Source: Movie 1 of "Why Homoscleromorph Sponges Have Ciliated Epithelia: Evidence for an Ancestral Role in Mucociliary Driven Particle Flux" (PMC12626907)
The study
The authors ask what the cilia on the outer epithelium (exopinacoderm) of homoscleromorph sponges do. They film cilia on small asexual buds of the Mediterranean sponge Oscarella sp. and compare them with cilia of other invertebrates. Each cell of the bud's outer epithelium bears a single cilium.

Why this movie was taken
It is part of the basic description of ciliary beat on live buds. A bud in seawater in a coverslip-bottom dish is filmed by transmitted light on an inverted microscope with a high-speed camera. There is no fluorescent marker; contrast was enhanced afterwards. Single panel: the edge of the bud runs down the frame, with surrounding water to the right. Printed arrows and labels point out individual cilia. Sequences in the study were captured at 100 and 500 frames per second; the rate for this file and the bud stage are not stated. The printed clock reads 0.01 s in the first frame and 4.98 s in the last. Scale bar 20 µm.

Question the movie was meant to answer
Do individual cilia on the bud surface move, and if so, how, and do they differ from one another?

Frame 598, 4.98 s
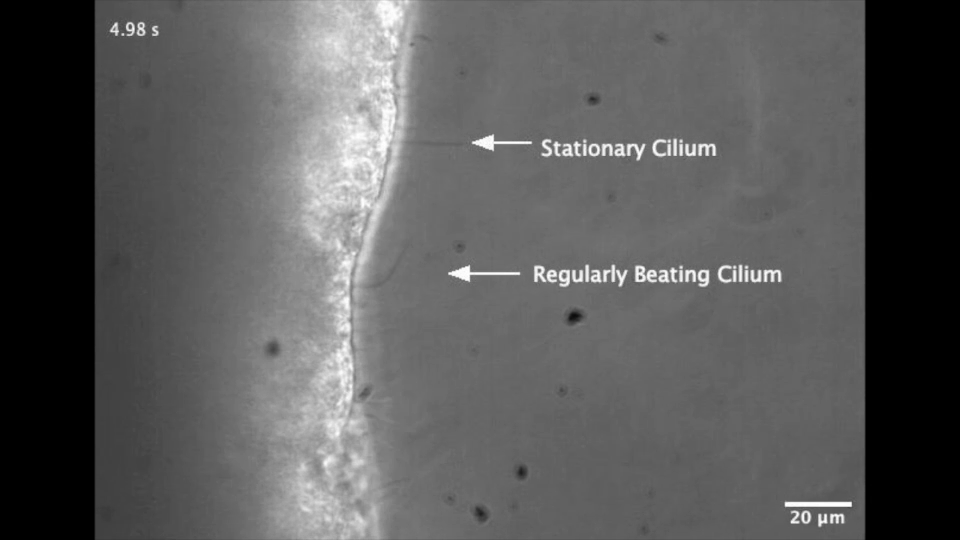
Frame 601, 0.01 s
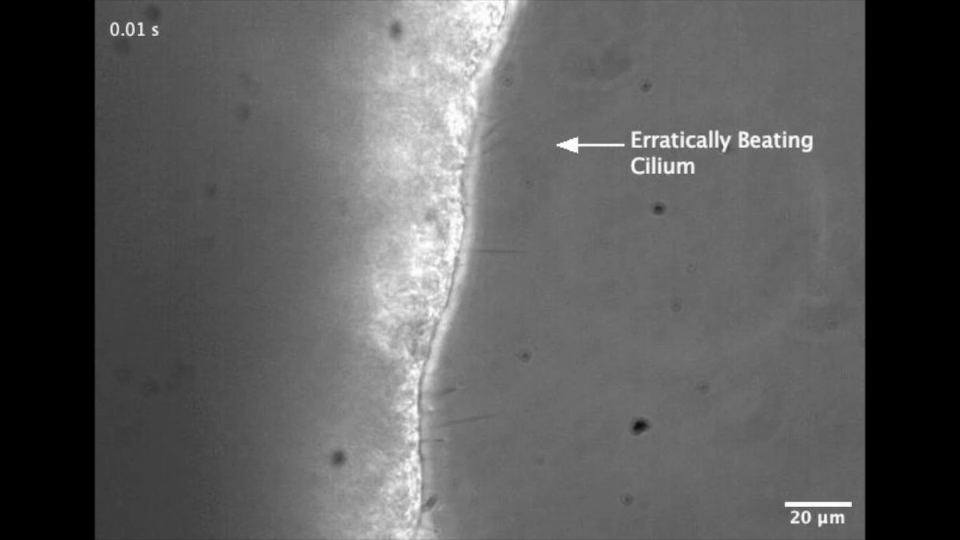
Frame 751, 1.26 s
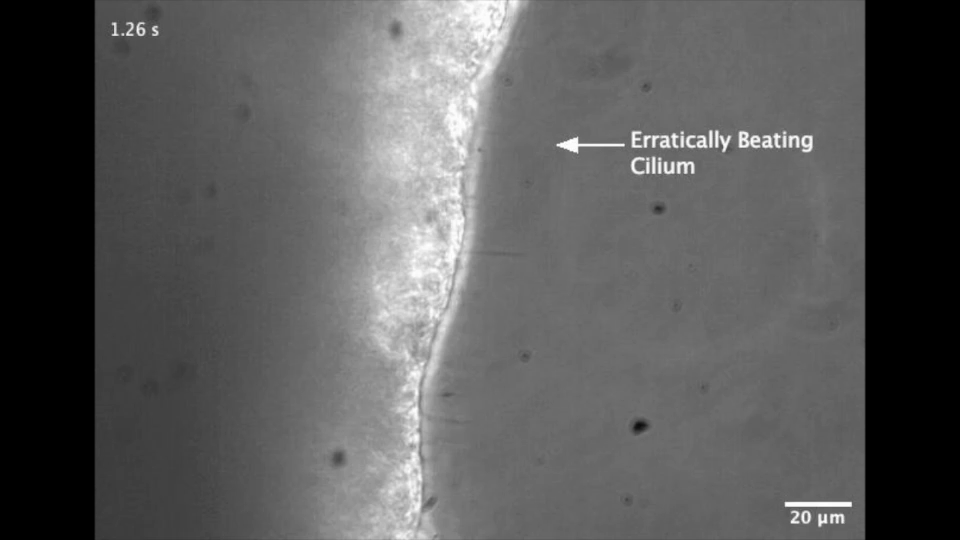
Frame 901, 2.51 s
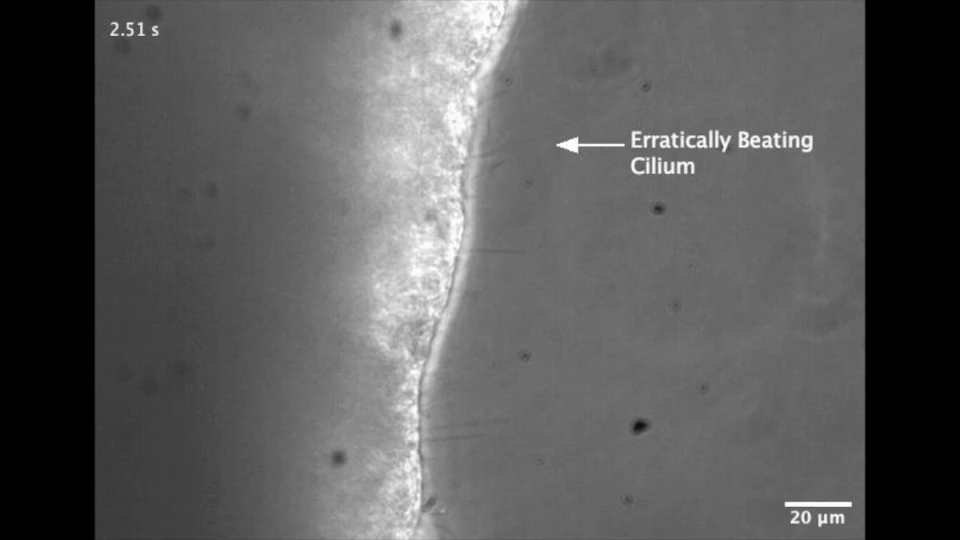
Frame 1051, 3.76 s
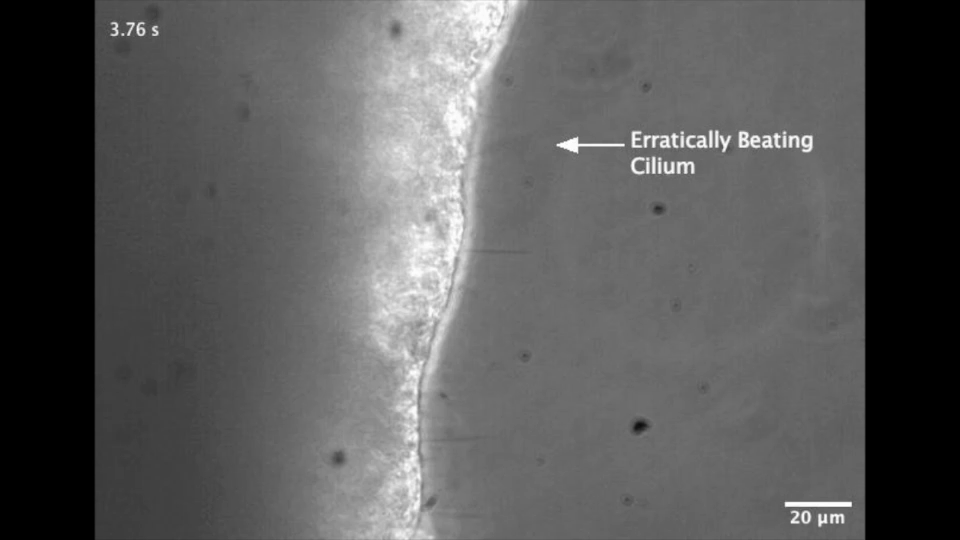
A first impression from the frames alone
Lower shaft held at one slant while the outer part keeps bending. From about 1.29 to 1.79 s the proximal shaft stays slanted away from the stationary cilium, while the outer part opens and hooks about every 0.15 s. That interval is close to a full beat elsewhere on the epithelium. If this is one cilium, the base and tip of a single axoneme are in different states: base arrested, tip oscillating. The background does not describe this. Regional control of dynein is an inference. A second cilium rises about 3 µm away and could contribute the moving tip.

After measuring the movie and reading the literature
Paused sponge cilium with an unassigned moving tip
One hair on a sponge bud really does stop at a slant for about half a second, but this film cannot tell whether the moving tip beyond it is its own or that of a neighbouring hair crossing the same line of sight.

Each cell of the Oscarella bud's outer layer carries one cilium. The first reader saw a cilium whose lower shaft stayed slanted for half a second while its outer part opened and hooked, and proposed that base and tip of one axoneme were in different states. That needs proof that shaft and tip belong to one cilium. The deciding test, a full-rate trace at two focal planes, cannot be run on this file.

The hold itself is real, as one event. With the static background removed, the strongest ridge stays within 13° of a 31° slant in 30 of 30 kept frames from 755 to 813, against 11 of 77 before and 33 of 93 after. It is not a splice or compression effect. The two halves of the movie are one recording cropped twice, so this is not an independent repeat.

The tip opens at about 755-763, 779, 797 and 815. The spacing resembles a beat, but the rhythm is not significant (p 0.13 to 0.67). In one of these four events, frame 815, two shafts are clearly separate. In later slow periods of the same short shaft, a neighbour based 3-4 µm away sweeps past it separately, and its interval stepped back from 815 falls within about three frames of the earlier openings. This favours a paused cilium crossed by a beating neighbour.

A further test went against that reading. If the neighbour was beating normally during the hold it should sometimes have stood apart. It does so in 6 of 20 frames at 863-901, but in at most 1 of 27 frames from 755 to 807. The paused shaft's end also hooks slightly in later frames when the neighbour is away. I therefore put the neighbour reading at about 45%, one cilium with a held base and moving outer part at 20%, and one cilium beating towards and away from the lens at 20%; the rest is mixed behaviour.

What is seen is the pause, the tip openings and a second cilium close by. Ownership of the tip is inferred; the cause of the pause, dynein and calcium are untested. The claim covers one site on one bud.

The source paper already reports that some bud cilia stutter, "stopping momentarily, before beating again". Its figures show crowded cilia, bead flow and beat frequencies, with no waveform of a single cilium. The other two movies contain no Oscarella. Regional control of the axoneme is known in trypanosomatid flagella, but nothing here demonstrates it. What remains is an ordinary pause, already described, with an unresolved tip.

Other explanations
1. One cilium, lower shaft held and outer part moving (first reader), about 0.2. For: no separate second shaft in 26 of 27 frames; continuous line at 763, 769, 777; line runs back to B's base. Against: two shafts at 815; B separate in later periods.
2. One cilium beating largely along the optical axis, so its base only looks held, about 0.2. For: dark end-on bulbs at 769-771, 787-791, 809; changing visible length; absence of another shaft. Against: little in-plane scatter for 30 of 30 frames at a site with large in-plane sweeps before and after. One focal plane cannot exclude it.
3. Both cilia slowed together on the same line, or A nodded by neighbours' flow, about 0.14. For: B missing in 755-807; small shaft nodding. Against: nodding not significantly periodic (p 0.67).
4. Compression, drift or splice, <0.01.

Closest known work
Nearest: PMC12626907 (source, passages opened). Same: momentary stops of single cilia on these buds. Left as new: only the measured length of one hold (about 0.5 s) and an unresolved base/tip difference.
PMC11971395 (passages opened): proximal- and distal-specific axonemal proteins affect beat frequency in trypanosomatid flagella; regional control exists there, but another organism and no held base in passages read.
PMC5589754 (passages opened): calaxin coordinates monocilia in sea urchin embryos; comparable monociliated field, no held base in passages read.
PMC5612019 and PMC4558020 (abstracts only): Trichoplax cilia stop and resume around feeding.
PMC6249098 (abstract only): dynein switching during bending.

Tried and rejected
Periodicity tests were not significant: shaft angle p 0.67, tip contrast p 0.67, long reach p 0.13. The 7.2 Hz peak in end contrast had no permutation test. Peak lists for B and tip mixed in other cilia. A ring beyond A's end exceeded twice the noise limit in 8 of 30 frames in the hold, and in 4 of 20 and 6 of 21 in the later periods when B is separate: no clear difference. This goes against B alone making the tip, but the ring can also catch B (865, 867) or a cilium above, so it was not used either way. Using the first half as a replicate was rejected: same recording. My first draft put the neighbour reading at 0.75; the second-shaft test lowered it.

